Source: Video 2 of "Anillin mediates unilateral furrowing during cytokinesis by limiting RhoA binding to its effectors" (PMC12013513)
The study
The authors use live imaging of the one-cell C. elegans zygote, RNAi and anillin fragments to ask how anillin (ANI-1) relates to signalling by the small GTPase RhoA (RHO-1 in worms) during cytokinesis.

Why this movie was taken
It is part of a set comparing proteins that act downstream of RhoA in embryos with and without anillin. Two embryos are shown side by side: left, control; right, ani-1(RNAi), depleted of anillin. Both express endogenously GFP-tagged Rho kinase (GFP::ROK LET-502; grey, brighter means more protein), a RhoA effector that the authors use as a readout of active RhoA. Spinning disk confocal, 100x objective, a single plane at the cell cortex, so regions that move out of this plane are no longer seen in focus. Embryos were mounted on an agar pad. One image every 2.5 s; the printed clock is seconds after nuclear envelope breakdown, from 105.0 s (around anaphase onset) to 260.0 s. Playback 8 frames/s. No scale bar is visible in the frames supplied.

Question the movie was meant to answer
Does depleting anillin affect the amount or distribution of Rho kinase at the cortex over time, and if so, how?

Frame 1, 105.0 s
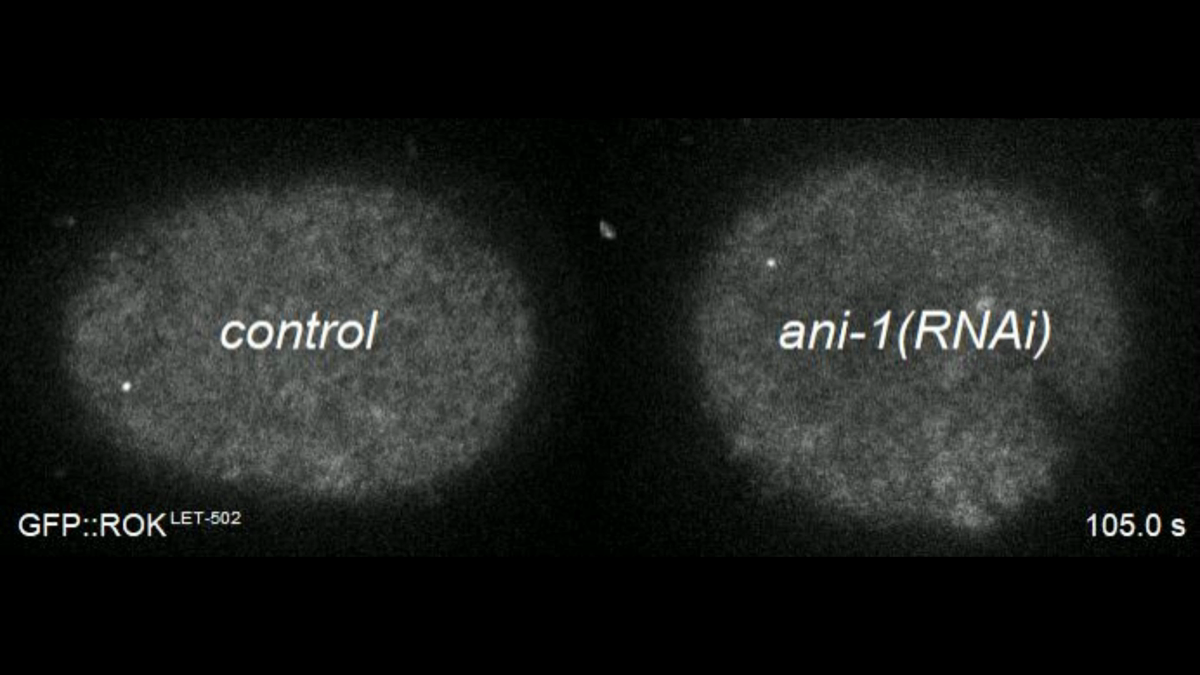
The C. elegans zygote is about to build its contractile ring. In this system, the RhoGEF ECT-2, activated by centralspindlin at the spindle midzone and patterned by the asters, loads RhoA with GTP in an equatorial band of cortex. Active RhoA turns on formin, which assembles actin filaments, and recruits Rho kinase (LET-502), which promotes myosin II activity by keeping its light chain phosphorylated. Anillin binds active RhoA, actin, myosin and septins, so it could simply scaffold the ring, stabilise active RhoA at the membrane, or compete with Rho kinase for it. Removing anillin tests these possibilities, with cortical GFP::ROK as the readout.

Around anaphase onset, neither zygote has a Rho kinase zone. In the control, the kinase is weak and finely mottled over the whole cortex, as expected if RhoA activity is still low and some of the haze is cytoplasmic protein. The anillin-depleted zygote is similarly dim overall, but has slightly brighter, coarser patches along one flank, beside a dark indentation. Those patches may be local RhoA activity, or cortex lying better in focus, so they are not yet an anillin effect. Each embryo's single bright dot, near one end, is possibly a polar body remnant, not ring signalling.

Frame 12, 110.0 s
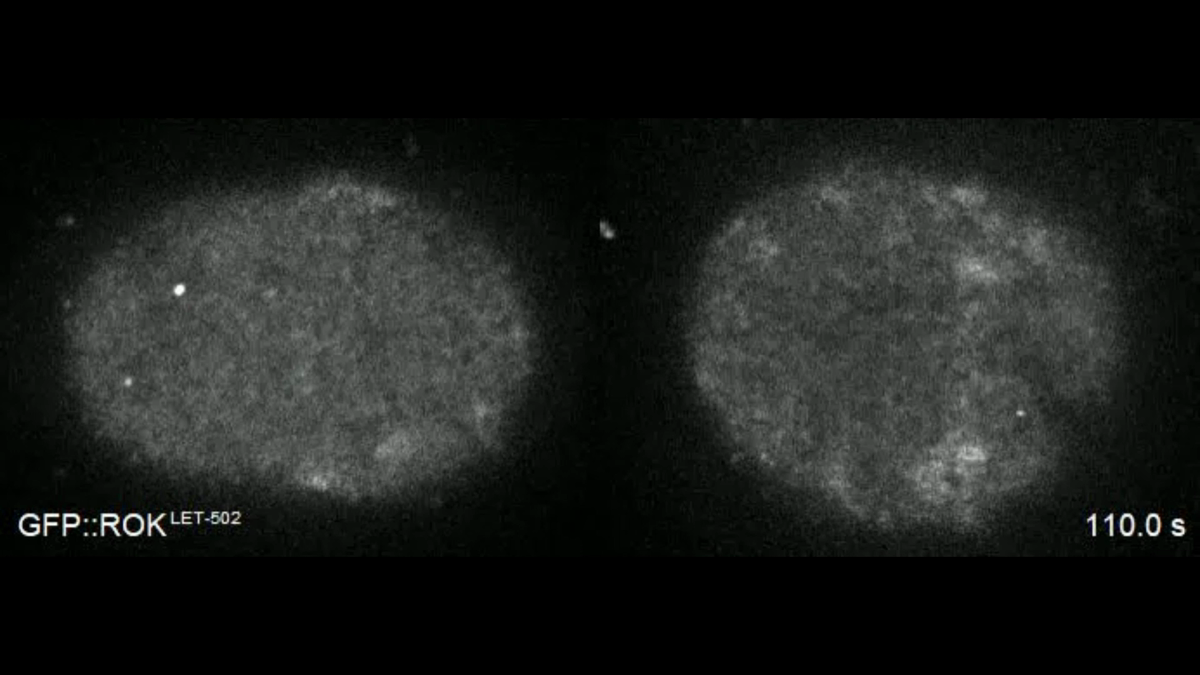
RhoA is probably starting to switch on at the cortex of both zygotes, in scattered patches rather than as a finished zone. In the control, Rho kinase gathers into small, faint clusters near the two long flanks and toward one end, while the cortex between them stays finely mottled. In the anillin-depleted zygote, the clusters are brighter and coarser. The strongest lie in a broken line across the cell, off-centre toward the indented end, with weaker ones elsewhere. They change shape within 2.5 s, which fits rapid exchange of the kinase on and off active RhoA, though cortical flow or tilt could contribute.

The flank patches noted earlier have sharpened into clusters, so local RhoA activity is now more likely than focus alone. The head start without anillin could mean less competition for RhoA, or just slightly earlier timing; one pair cannot tell.

The control's first bright dot stays in place and dims while a second appears at a new site, and the anillin-depleted zygote's dot vanishes. A polar body remnant is therefore unlikely; they are probably small particles that enter and leave the focal plane, some of them nearly stationary.

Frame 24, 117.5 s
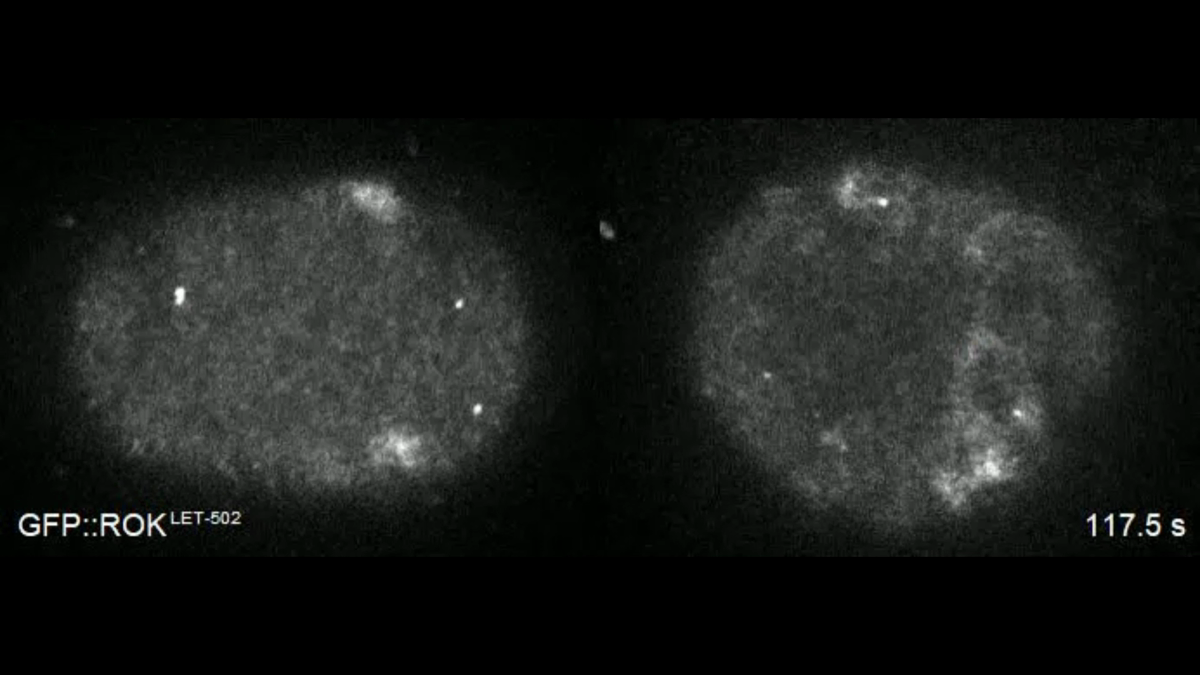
Both zygotes are concentrating Rho kinase into fewer, stronger foci, suggesting that RhoA activation is reinforcing itself locally while surrounding cortex stays quiet. In the control, the kinase builds two compact patches within about 5 s, on opposite flanks at nearly the same position along the long axis, slightly off-centre. These probably mark the edges of the future equatorial zone, although the cortex between them is still only finely mottled. Because the rest of the rim does not brighten, edge-on viewing alone is unlikely.

Without anillin, the kinase remains more dispersed: one flank cluster strengthens, an earlier cluster in the line across the cell fades, and a loop-like strand forms beside a dimmer centre. A separate patch grows on the opposite flank. Local activation followed by inhibition could produce this remodelling. The control's patches are now comparably bright, so the head start in peak brightness is nearly gone. Yet kinase-rich cortex still covers about 10% of the anillin-depleted cell's imaged surface against about 4% of the control's, so the total is higher as well as more spread.

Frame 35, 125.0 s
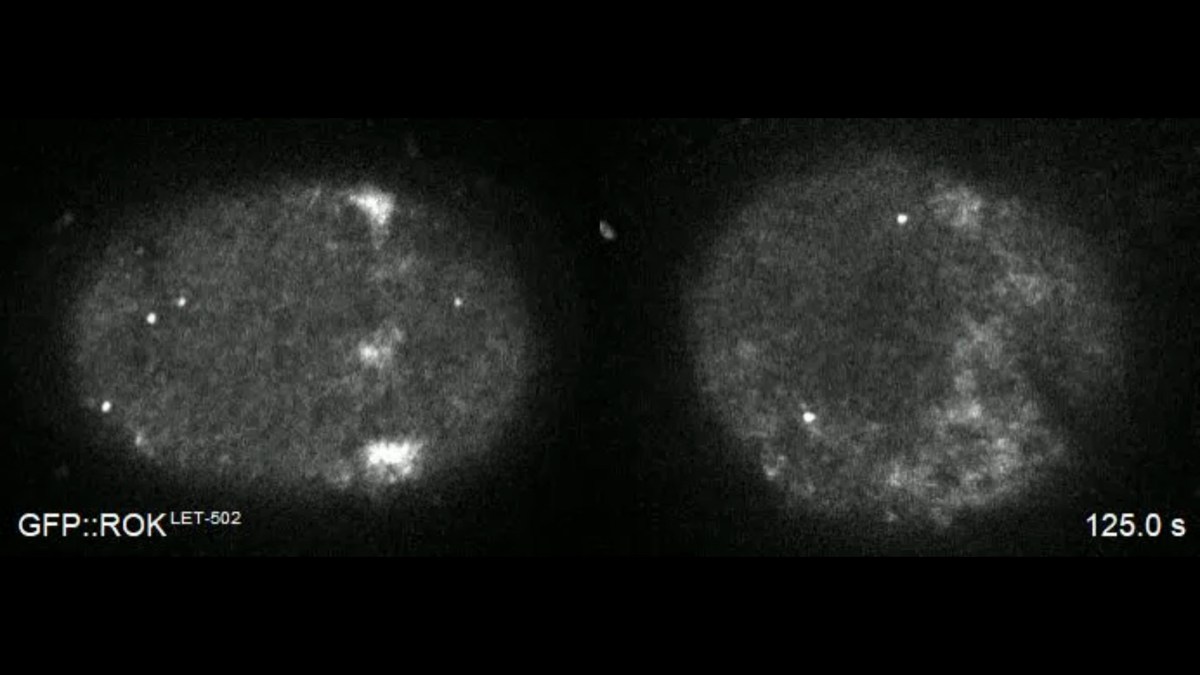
RhoA activity is lining up into an equatorial zone in both zygotes, and it forms by new foci igniting. In the control, a third Rho kinase cluster emerges midway between the two flank patches, faint at 120 s and compact by 125 s, with weaker clusters beside it. It arises separately from the patches, so neither sideways spread nor edge-on viewing explains it. The flank patches brighten too, and all three share a narrow line across the cell, supporting my guess that they marked the future zone. Local positive feedback, perhaps aided by contractile flow, could sharpen them.

Without anillin, the strong flank cluster spreads and dims while the loop beside it breaks up. The opposite-flank patch fades, then another appears nearer the indented end. Together the clusters now make a broad, patchy band across the cell. The control's foci are now clearly brighter at their peaks, by nearly half, but kinase-rich cortex covers about twice as much of the anillin-depleted cell, so its total recruitment is still higher. Anillin might therefore help focus active RhoA or the cortex carrying it, rather than recruit the kinase; differences in timing or cell tilt remain possible.

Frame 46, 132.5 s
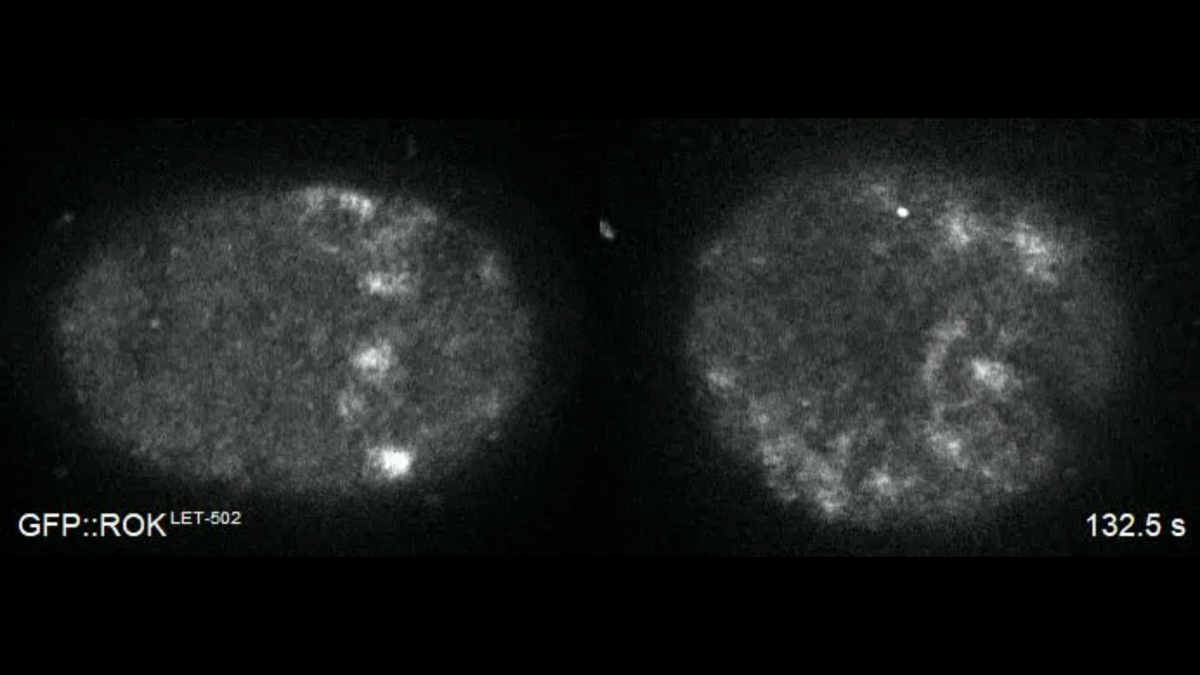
RhoA activity is filling in the control's equatorial line focus by focus while existing foci turn over. A new Rho kinase cluster lights up between one flank patch and the central focus, diffuse at 130 s and compact by 132.5 s. Meanwhile that flank patch dims and splits into a curved set of weaker clusters, and the opposite one shrinks to a compact focus. Fading beside fresh ignition fits local RhoA activation followed by delayed inhibition, probably through GAP recruitment, though cortex leaving focus could add to the dimming at the flank.

Without anillin, the broad patch beside the indentation breaks up, leaving a thin curved strand around a strengthening focus. It could be a moving front of RhoA activity or kinase along gathered actomyosin. New clusters also ignite along the flank away from the indentation, so my "band across the cell" was too orderly. RhoA still fires readily without anillin, with the brightness gap narrowing; its confinement remains the clearer difference.

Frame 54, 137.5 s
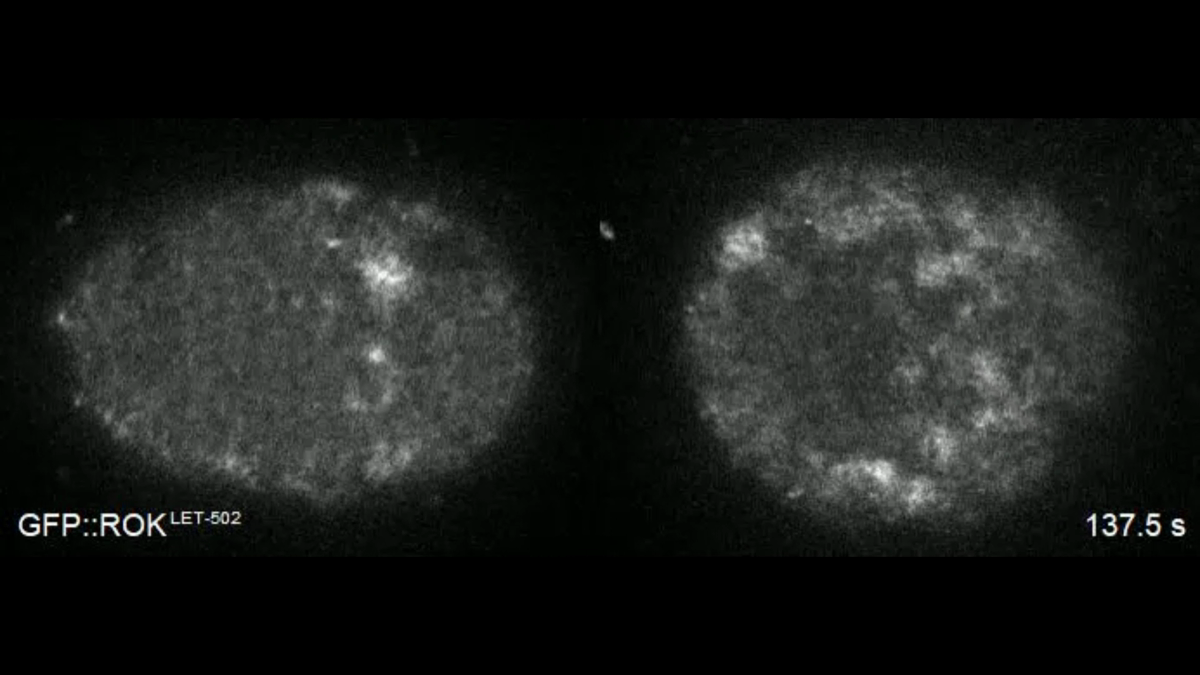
RhoA activity keeps turning over in both zygotes, but only the control holds it mainly to one equatorial line. There, the Rho kinase cluster that ignited between flank and centre grows and becomes the brightest, while the central focus shrinks to a small point and the opposite flank focus breaks into a faint patch. New foci seem to fire within a persistent zone, as expected if spindle cues set the position while local activation and inhibition set the pulses. Weak clusters along the rim toward the far end show that confinement is not absolute.

Without anillin, the curved strand and its strong focus break up within 2.5 s, favouring a transient RhoA pulse over a stable actomyosin bundle. A patch emerges at 135 s far from the indented end and brightens by 137.5 s, while others strengthen along both flanks. Kinase recruitment is therefore vigorous but widely scattered. The dim centre could be quiet cortex or a slightly deeper focal plane.

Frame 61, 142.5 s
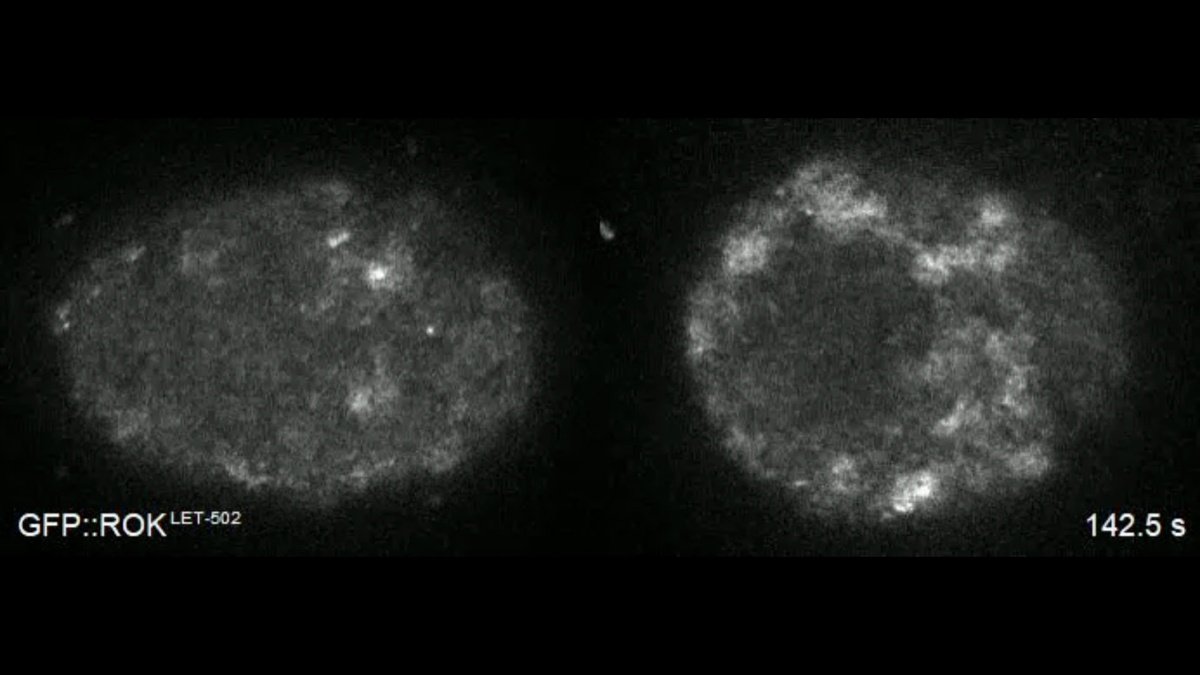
Rho kinase recruitment is surging without anillin while the control's foci weaken, so a difference in amount that was about twofold by area at 135 s widens to about fourfold. In the anillin-depleted zygote, clusters on both flanks and inside the indentation enlarge and partly merge, until kinase-rich cortex covers nearly a quarter of the imaged surface. By 142.5 s a thin strand joins a flank cluster to an inner one. This fits RhoA activation spreading between neighbouring patches, though actomyosin could also be pulling kinase-rich cortex together. The result is a broad, irregular arc around a quiet region. Aster-based inhibition of RhoA could keep that region quiet, but a plane cutting just beneath the cortex there would give a similar arc.

In the control, the dominant cluster shrinks to a compact focus and the central point fades, while a patch beyond it strengthens near the same line: turnover within a held zone. The gain without anillin would fit less competition for active RhoA or weaker inhibition, but pulse timing or cortical focus could contribute.

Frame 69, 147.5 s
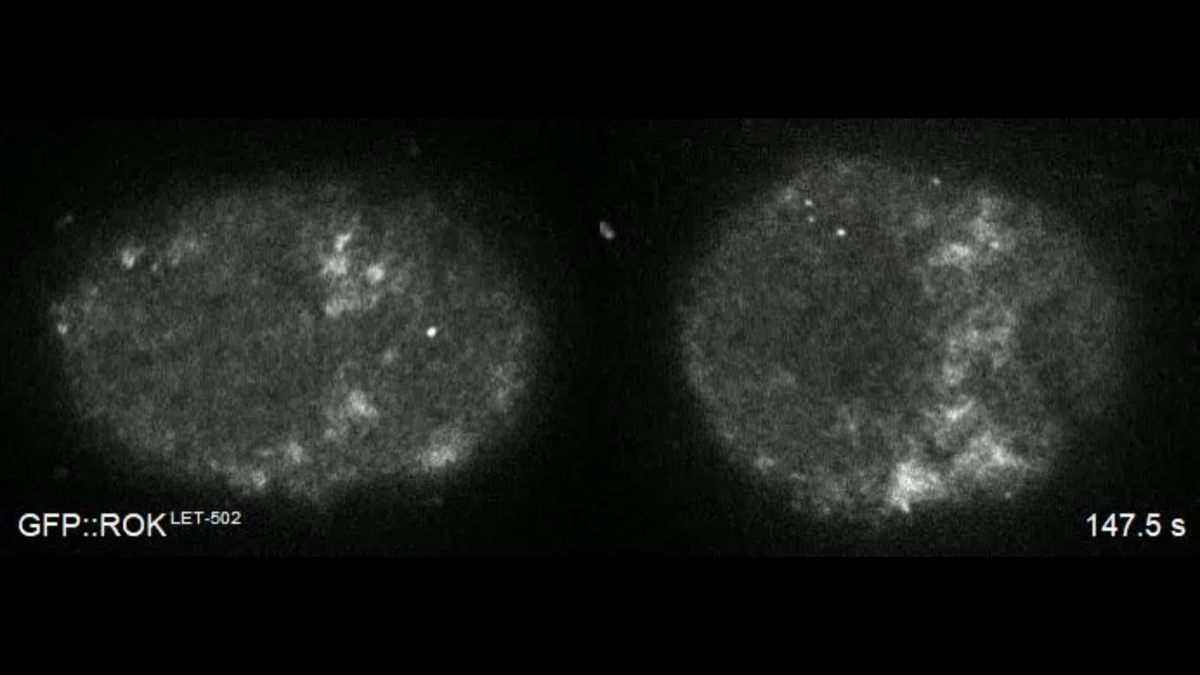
Without anillin, RhoA activity is now clearing from the half of the zygote away from the indentation and persisting in a band across the cell. The Rho kinase arc there weakens by 145 s and is almost gone by 147.5 s, and the strand linking it to the inner cluster goes with it. The band between the flanks remains strong, so a simple loss of focus is unlikely, though tilt could contribute. Delayed GAP-driven inhibition would end those pulses. Aster-based inhibition might stop new ones, but the cleared half lies farther from the off-centre zone and so is probably anterior, whereas in other work asters strip the activator ECT-2 mainly from the posterior cortex (PMC9799973). The sharp dots left where the arc faded could be kinase-bearing particles.

In the control, the dominant focus splits into a small group of clusters and flank clusters flare outside it. The new foci ignite on the far side of the old line, so by 145 s the zone's centre has moved about 7% of the cell's length toward the probable anterior. Fresh firing beside fading foci, cortical flow, or slight rotation of the cell would each shift it.

Without anillin the zygote can thus still position a zone, here broader and more kinase-rich than the control's.

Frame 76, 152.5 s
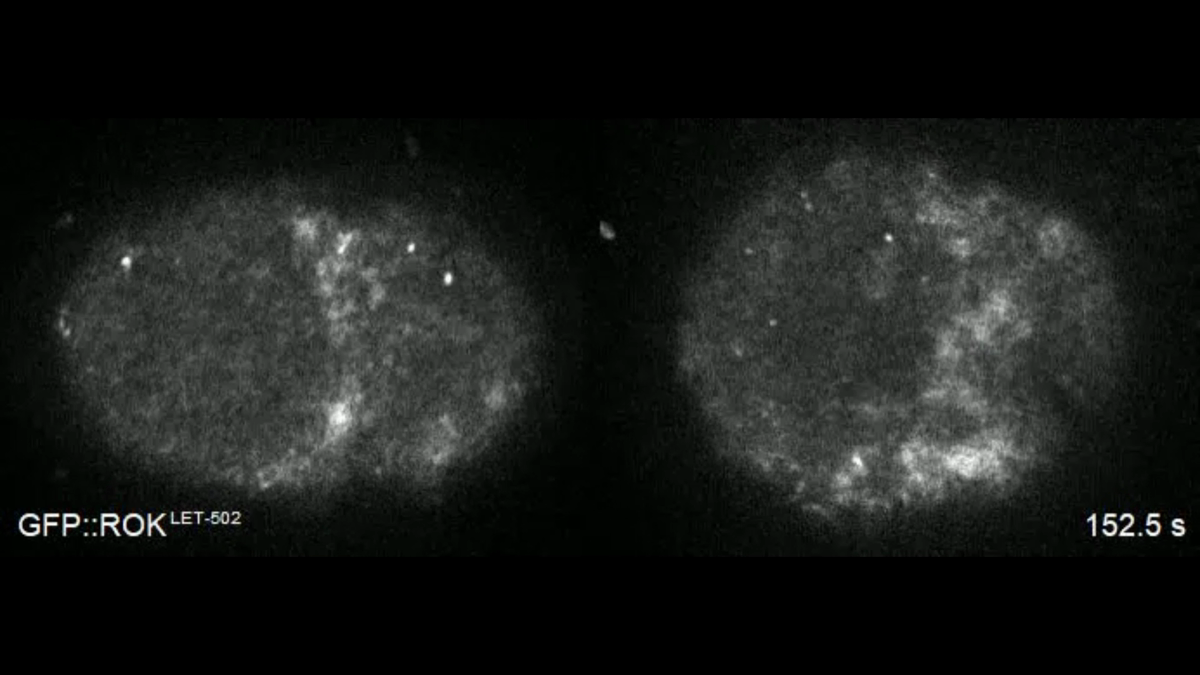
The control's RhoA zone is now closing into a narrow, nearly continuous equatorial band. Rho kinase fills the gap between the two cluster groups with weaker signal, and the loose group nearer one flank tightens into a string of foci. The rim clusters toward the far end fade, while some persist on the other side of the line. A shallow notch appears where the line meets one flank, probably the start of furrowing. Recruitment at new sites fills the gap, while myosin-driven flow toward the equator could be compacting the band.

Without anillin, the zone also becomes more continuous but stays about two and a half times wider. Two flank clusters join into a thick bar by 150 s. A patch beside it and a bright inner cluster flare then, and both weaken by 152.5 s, so pulsing continues inside the band. Anillin therefore seems dispensable for positioning and linking the zone, but probably helps narrow it. Weaker compaction or extra RhoA activation would both fit; slower timing or a different cell tilt might too.

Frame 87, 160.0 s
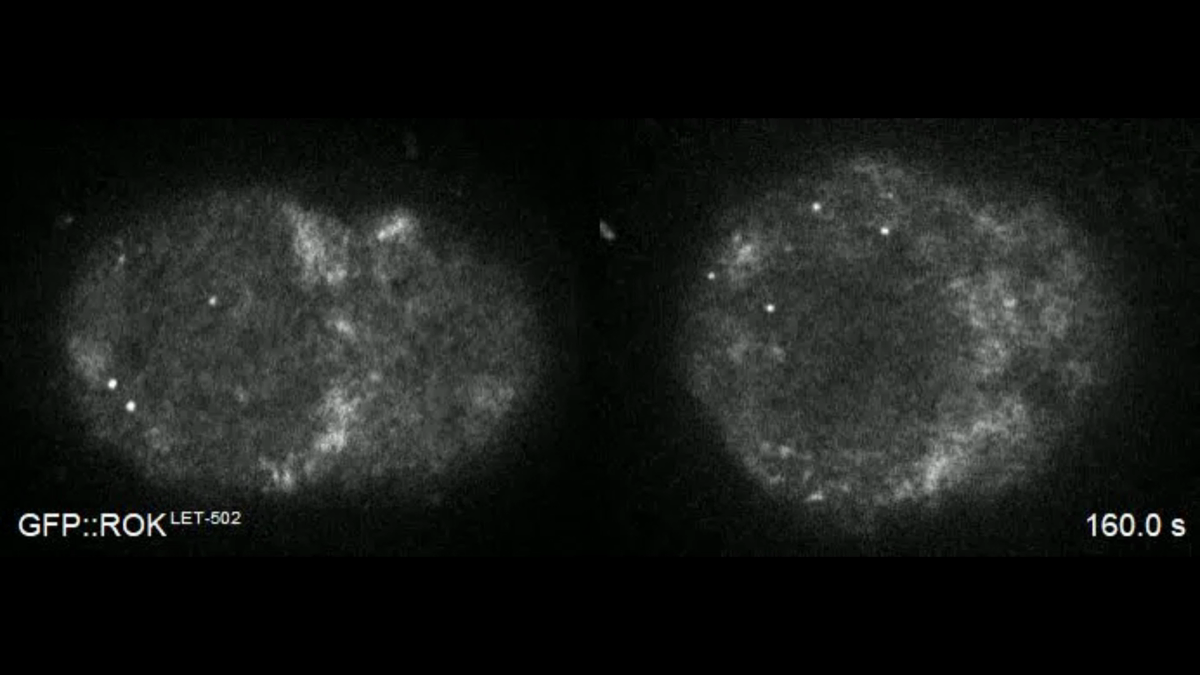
RhoA activity is turning over within the zone in both zygotes, while the control begins to furrow. The control's Rho kinase band tightens at 155 s, then thins in the middle by 160 s to a few weak foci, so the continuity I described was brief. The notch at one flank deepens, and kinase strengthens on both its lips. Ring contraction is probably folding the cortex inward there, though fresh RhoA pulses could add to the lip signal. Pulse inhibition, or cortex sinking out of the plane, could explain the thinner middle.

Without anillin, the thick flank bar narrows into an oblique strand, and the inner band weakens into a broad, diffuse meshwork. Its foci are no longer brighter than the control's, but kinase-rich cortex still covers about 1.4 times as much surface, so the excess has shrunk rather than vanished. No comparable new notch appears, which fits poorer compaction or simply later furrowing. Fresh patches also arise near the end opposite the zone in both zygotes, so clearance there is incomplete and not an anillin-specific defect.

